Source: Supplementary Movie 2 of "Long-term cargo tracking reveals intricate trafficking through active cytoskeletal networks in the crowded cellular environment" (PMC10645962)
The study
The authors use interferometric scattering (iSCAT) microscopy, a label-free method, combined with fluorescence microscopy, to track intracellular cargos in living COS-7 cells (monkey kidney fibroblast line) at 37 °C.

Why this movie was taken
Cells were incubated for 6 h with 20-nm fluorescent polystyrene beads, which cells take up into vesicles, so that cargos could be identified by fluorescence and compared with iSCAT. The movie appears to be a single-panel, grayscale close-up of the fluorescence channel; bright signal is bead fluorescence, and the cell itself is unlabelled. It goes with a figure that follows two individual beads, one per movie; the text available does not state which bead is shown here. Bead fluorescence was recorded at 10 Hz. The printed clock runs from 0.0 to 172.8 s; most pictures seem to be repeated about four times in the file, giving roughly 0.4 s between distinct pictures. A scale bar is drawn but its length is not given.

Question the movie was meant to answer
How does the position of a single internalised bead change over time, and what kind of motion is it?

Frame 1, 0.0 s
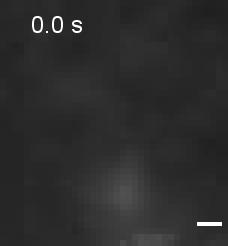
This COS-7 cell has been taking up 20-nm polystyrene beads for six hours, so by now most internalised beads probably sit inside endosomes or lysosomes rather than free in the cytosol. From other work, such vesicles are hauled along microtubules by dynein, mostly toward the cell centre, and by kinesins, mostly toward the periphery. Between runs they pause, reverse or switch tracks, and they jiggle within a mesh of actin, ER and other organelles, itself stirred by motor activity. The experiment asks which of these behaviours one bead-carrying cargo shows over nearly three minutes: directed runs, confined jitter, or alternation between them.

At the start, one cargo glows as a dim, diffuse spot, and a second bead signal is cut off by the nearby edge of the field. The rest of the cytoplasm looks empty only because just the beads fluoresce; tracks, motors and neighbouring organelles are invisible here. The spot's blurred size reflects optics, so it reveals neither the vesicle's dimensions nor how many beads it holds, and its weak signal could mean few beads or a cargo slightly out of focus. A single frame cannot show whether this cargo is tethered, diffusing or being carried.

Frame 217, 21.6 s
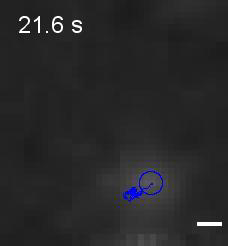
The cargo spends most of this interval held in place, then abruptly shifts to a new position. Until about 20.7 s its plotted trajectory folds back on itself, filling a patch smaller than the scale bar with no lasting direction. That fits a vesicle tethered to a filament or caged by neighbouring actin, ER and organelles, although localisation error on such a dim spot must contribute to the scatter.

Between 20.7 and 21.6 s the vesicle leaves this patch along a thin, barely retraced path at roughly one scale bar per second, ending nearly one scale bar from the patch centre. The bead's glow moves with it while the signal at the field edge stays put, so drift of the whole cell or stage is unlikely. Probably a motor engaged and pulled the vesicle free, but a hop into a neighbouring gap or a tug from the moving cytoskeleton could also produce one short step. Continued travel along this line would favour motor transport; renewed jitter would leave it open.

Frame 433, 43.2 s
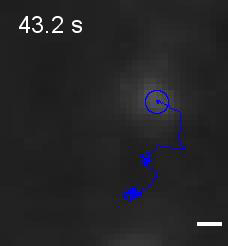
The cargo now alternates between runs and pauses, which strengthens the case for motor-driven transport. Its first escape curves into a second patch by about 24 s, where the vesicle jitters for about 14 s without net progress, so it has probably been caught or caged again, or its motors have stalled or detached.

At about 38 s the vesicle breaks out once more and covers roughly four scale bars of path by 42.6 s, close to one scale bar per second. It travels in nearly straight segments joined by sharp turns, with a short backtrack before the near-right-angle turn. Free diffusion would rarely give such straight, mostly unretraced stretches, and the fading edge signal again does not travel with the bead, arguing against whole-cell drift.

The corners probably mark switches between crossing microtubules or steering around an obstacle, though neither is visible. The unlabelled tracks' polarity is unknown, so dynein and kinesin cannot be distinguished. A small new cluster at the path's end hints at another pause.

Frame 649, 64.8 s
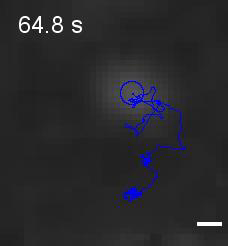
The cargo stops making steady headway and shuttles back and forth, crossing and reusing its own path in a region about two scale bars wide. The pause suggested at 43.2 s ends by about 46 s: the vesicle loops locally, turns through a tight hairpin and jitters in a new patch from about 51 to 56.4 s. It then runs almost straight back to its earlier stop and on into a side excursion, covering nearly three scale bars by 58.2 s, its fastest travel so far at about 1.5 scale bars per second. It wanders back out of the side branch by 63.6 s, and a second quick run returns it by 64.8 s to beside the patch it held at 54.0 s. Despite this long path, it ends only about one scale bar from where it began.

Near-straight returns at such speed suggest motion guided by a track. Dynein and kinesin on the same vesicle probably alternate in control, or the cargo switches among crossing microtubules of different polarity; purified dynein and kinesin on vesicles can produce runs, pauses and reversals without added regulators (PMC10662051). The looping, jittery parts could instead be loosely tethered diffusion or motion of the cytoskeleton itself, so not every reversal need be a motor switch.

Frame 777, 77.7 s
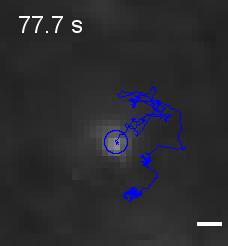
The cargo resumes directed transport along routes it has already used, then goes beyond them into new cytoplasm. After a short excursion past the upper patch, it doubles back, and from 66 to 69 s it runs about two scale bars to the place where it came out of its side branch at about 63.6 s. It lingers there until about 71 s, then heads down that side branch again, passes its previous turning point and stops about two scale bars away by 75.6 s.

This second use of the same corridor supports a persistent track, probably one microtubule or a bundle. The new path is offset and looped in places, however, so the vesicle may be swinging on its motors, switching between neighbouring filaments or squeezing around obstacles.

From 75.6 to 77.7 s, the cargo barely moves sideways, yet within about 0.3 s of its stop a compact core appears in the bead signal and stays. It has probably moved vertically toward the focal plane rather than gained beads, so the plotted path misses part of its three-dimensional motion; a sudden shift in the microscope's focus would look the same. The wider glow around the core hardly falls, so another bead carried at a different depth is also possible.

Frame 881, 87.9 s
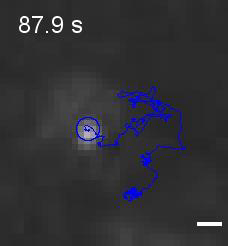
The cargo advances into new cytoplasm in two short steps separated by pauses, instead of returning along its old corridor. It stays at its stopping place until about 79 s, then by 81.0 s has moved roughly two-thirds of a scale bar along an almost straight path. It lingers there in a small loop until about 84.6 s, turns, and follows a short arc to a new stop by 86.4 s, where it jitters again. Its net gain is only slightly more than one scale bar in 10 s.

The straight first step fits a brief motor pull. The loop and turn could be the vesicle detaching and rebinding, changing tracks or working around an obstacle; the arc alone could also be a bending filament or cytoskeletal drag.

The bead signal dips around 79 and 82.8 s and briefly again after 85 s, but it mostly keeps the compact core gained at 75.9 s and is brightest yet by 88 s. The shift toward focus has therefore lasted, with smaller vertical movements probably superimposed. The faint haze beside the core has kept nearly the same offset since before 75 s, so it travels with the cargo. It is probably the cargo's own out-of-focus light, or a second bead carried with it, rather than a stationary neighbour.

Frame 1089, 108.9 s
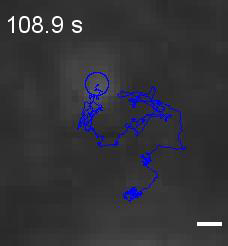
The cargo stops advancing and shuttles back and forth over one short stretch of cytoplasm. It moves away from its last stop by 91 s, is back near it at about 94 s, out again from 96 to 98.7 s and back at about 101 s. It then leaves the far end of this stretch by 105.3 s and creeps on to 108.9 s, for a net gain of nearly two scale bars in 21 s.

The returns lay down roughly parallel, slightly offset strands, unlike the compact clumps of its first pauses. This elongated pattern suggests guidance along an axis, probably dynein and kinesin alternating on one swaying microtubule or a small bundle. Diffusion in a narrow gap between organelles, or a flexing filament carrying the tethered vesicle, could look similar.

The compact core of the bead signal is brightest from about 94 to 97.8 s, then drops to less than half from about 98 to 103 s, while the wider glow that accompanies the cargo barely changes. The vesicle has probably left the focal plane for several seconds and partly returned by 105 s, so the smallest kinks in its path are uncertain.

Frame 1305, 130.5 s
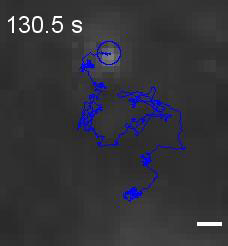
The cargo gives up shuttling and returns to the stop-and-go transport of its first 40 s. It jitters at its latest stop through 112.5 s, then by about 114 s has moved nearly one scale bar along an almost straight line into new cytoplasm. It stays there until about 127 s, confined to a patch about half a scale bar wide. By 130.5 s it has left by a bent path, ending about one scale bar away.

The thin, barely retraced steps between compact clumps fit brief motor pulls separated by tethering or caging. The bend on leaving could mean that the vesicle caught a different microtubule or skirted an obstacle, while cytoskeletal drag could also explain single steps this short.

During the long pause the bead signal is mostly brighter and more compact, so the vesicle was probably held near focus. Localisation should be better here, making it more likely that some of the residual jitter is real motion within a tight cage.

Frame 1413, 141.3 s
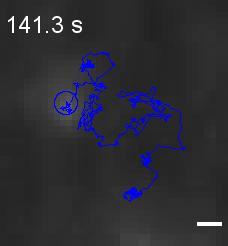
The cargo makes its first run of several scale bars since about 75 s, then stalls again. From 130.5 to 135.9 s the vesicle covers roughly three scale bars of path, turning sharply and coming back to the edge of its 112.5 s stop by a different route. That closes a loop. It crosses this spot with little delay, goes on about two-thirds of a scale bar by 134.1 s, turns again, and stops beside the strands it laid down while shuttling.

The thin, mostly unretraced segments favour motor pulling over diffusion. Meeting the old path from a new direction suggests a junction, probably crossing microtubules where the vesicle can change tracks, though obstacles could also shape the loop.

From 135.9 to 141.3 s the cargo jitters within about half a scale bar, presumably tethered or caged. Its bead signal is compact until about 137.5 s, then dims and broadens, so it has probably moved partly out of focus and the latest jitter is less certain.

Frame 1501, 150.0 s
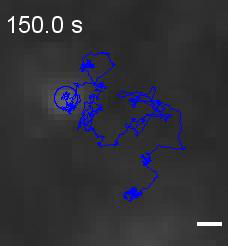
The cargo stays almost in place, making one short hop between neighbouring holding sites. Through 144.0 s it only fills in its existing patch, so it probably remains tethered or caged. Between about 145.5 and 147.0 s the vesicle swings out toward the strands left by its shuttling, curls back and settles less than half a scale bar from the patch centre. It then jitters in this new, smaller cluster until 150.0 s.

The curved detour makes this step less clearly a motor run than the earlier straight segments. The vesicle may have slipped around an obstacle into a neighbouring gap, pivoted on a tether, or briefly caught and lost a microtubule; a shifting cytoskeletal mesh could also carry it.

The bead signal is compact just before the hop, nearly loses its core at 146.1 to 146.4 s, and is compact again by 147.0 s. The start and end sites are therefore well supported, while the looped route between them is the least certain part; the vesicle may have dipped out of focus as it moved. By 150.0 s the signal is dimmer again, suggesting that vertical motion continues during this lateral stall.

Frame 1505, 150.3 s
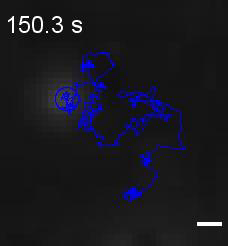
The cargo remains held at its latest stop, and its plotted position shifts by less than a tenth of a scale bar. That is within its recent jitter and probably close to the localisation error for so faint a spot. A vesicle on an active motor could have moved visibly in 0.3 s, as this one did in its faster runs, so it is probably still tethered or caged. An interval this short cannot show whether its motors are detached, stalled or pulling against each other; work on other vesicles found that motors stay engaged during pauses and pull against local resistance (PMC12937800).

The whole field darkens, but what disappears is mainly an even background: the bead's brightness above that background stays close to its recent low values. This is therefore a change in background light or display, not a vertical move of the vesicle or a loss of beads.

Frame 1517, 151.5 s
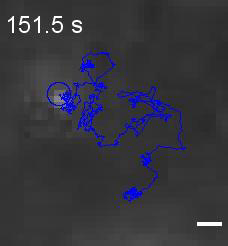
The cargo begins to edge out of its latest holding site, but has not clearly escaped. It stays put until about 150.9 s, then its plotted position creeps in one direction, away from the strands left by its shuttling. By 151.5 s it lies just beyond the cluster, about a third of a scale bar from where it started.

Successive small steps the same way are unlike its back-and-forth jitter, so a motor may be starting to pull, or the vesicle's tether or cage may be giving way. The move also points toward the side where the glow that travels with the cargo is stronger, and at 151.5 s the brightest signal lags behind the plotted position, so that glow could be biasing the localisation. Only continued travel would show a real run.

The even background returns at 151.5 s after about a second's absence. The cargo's brightness above it has hardly changed, so the brighter picture does not show that the vesicle moved toward focus.

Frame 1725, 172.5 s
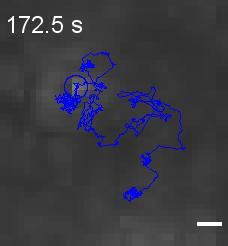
The cargo stays held for most of this interval, then backs out along the route by which it arrived. The outward creep at 151.5 s was not an escape: the vesicle reaches its farthest point at about 152.4 s and is back by 154 s, and it goes on jittering across a patch nearly one scale bar wide. This patch merges the two holding sites I separated at 150.0 s, so they were probably parts of one roomy cage, or the range of a loose tether. From about 167 s the vesicle keeps to the side of this patch facing its shuttling strands. Counting from 135.9 s, this is its longest confinement in the movie, nearly 36 s.

Only after 171.6 s does it leave, moving about half a scale bar in less than a second to the corner where it turned at 134.1 s. Its bead signal moves with it, and the path closely overlies the old straight segment. Probably it re-engaged the same microtubule in the opposite direction, although a move this short could also be diffusion through the same gap.

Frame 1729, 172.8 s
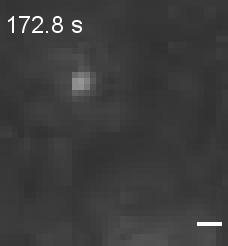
The cargo is still at the corner it had just reached, and any shift in 0.3 s is too small to separate from localisation error. The drawn trajectory disappears, but the bead signal remains, so the vesicle itself was not lost. Whether it was about to retrace its old route further stays unknown.

With no overlay in the way, this picture can be compared directly with the opening one: the bead signal is now about half as wide and roughly four times brighter above its surroundings. That supports a real net approach to the focal plane during the movie, by the vesicle or through a shift in focus. Only a faint trace of the surrounding glow remains visible here.

Over the whole movie, the cargo ended only about five scale bars from its start, despite a far longer path of runs, reversals and confined pauses. That is neither simple diffusion nor steady transport. Intermittent motor pulling along shared microtubules, interrupted by tethering or crowding, remains the most likely explanation, though neither motors nor tracks were seen.

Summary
COS-7 cells take up beads into vesicles. In other work, dynein and kinesins haul such vesicles along microtubules, while tethering and crowding by actin, ER and organelles hold them back. This cargo alternated between holding and moving. It stayed in one patch until about 20.7 s, moved to a second patch, and jittered there from 24 to 38 s. It then ran about four scale bars of path by 42.6 s, in straight segments with sharp turns. From 43 to 76 s it reversed and reused its own routes before entering new cytoplasm, with its fastest run, about 1.5 scale bars per second, at 56 to 58 s. As it stopped at about 76 s its broad signal gained a compact core that largely persisted, so it probably came closer to focus. It shuttled along one short stretch from about 89 to 105 s, then stepped onward and paused from 114 to 127 s. A loop brought it back to an earlier stop by about 133 s. Its longest confinement followed, from 136 to about 171.6 s, before it backed out along its arrival route. Motors, tracks and barriers are inferred; none is visible.

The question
The bead moves intermittently: confined jitter alternates with fast, nearly straight runs and reversals. It ends about five scale bars from its start, after a far longer path. The movie answers clearly how the lateral position changes: the trajectory at 64.8 s shows early clumps joined by thin runs, 130.5 s adds the shuttling strands, and 150.3 s shows the closed loop and part of the late confinement. It answers the kind of motion only partly. Averaged over the whole track, mean squared displacement grows almost in proportion to time beyond a few seconds, as in diffusion, but this average hides two states: slow, subdiffusive spreading during holds, and runs at roughly 0.6 to 1.7 scale bars per second whose net displacement is 90% or more of their path. Intermittent motor transport fits this best, but cytoskeletal drag could explain short steps. Absolute speed and motor identity remain unknown, and vertical motion is seen only as changes in sharpness, which a focus shift could also cause. At 172.8 s the bead remains visible without its trajectory.

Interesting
First, the cargo paused near one site until about 112.5 s, yet crossed it with little delay around 133 s. Pausing may therefore depend on the vesicle's motor or tether state, not just fixed obstacles; in other vesicles, motors stay engaged during pauses and help free the cargo (PMC12937800). Confidence is low, from one revisit. Many cargos could be tracked through the same sites with labelled microtubules and ER.

Second, the cargo shuttled between about 89 and 105 s along offset, roughly parallel strands. Opposing motors may have alternated on a swaying microtubule or small bundle. Confidence is moderate for axial guidance, low for motor switching. Imaging labelled microtubules alongside the bead, with acute dynein or kinesin-1 inhibition, would test this.

Third, the late confinement from 136 to about 171.6 s spanned nearly one scale bar and ended with a retreat along the arrival path. The vesicle may have been in a roomy cage or on a loose tether beside a persistent track. Confidence is moderate for confinement, low for its cause. Three-dimensional tracking with labelled ER and actin, then mild actin disruption, could separate these explanations.

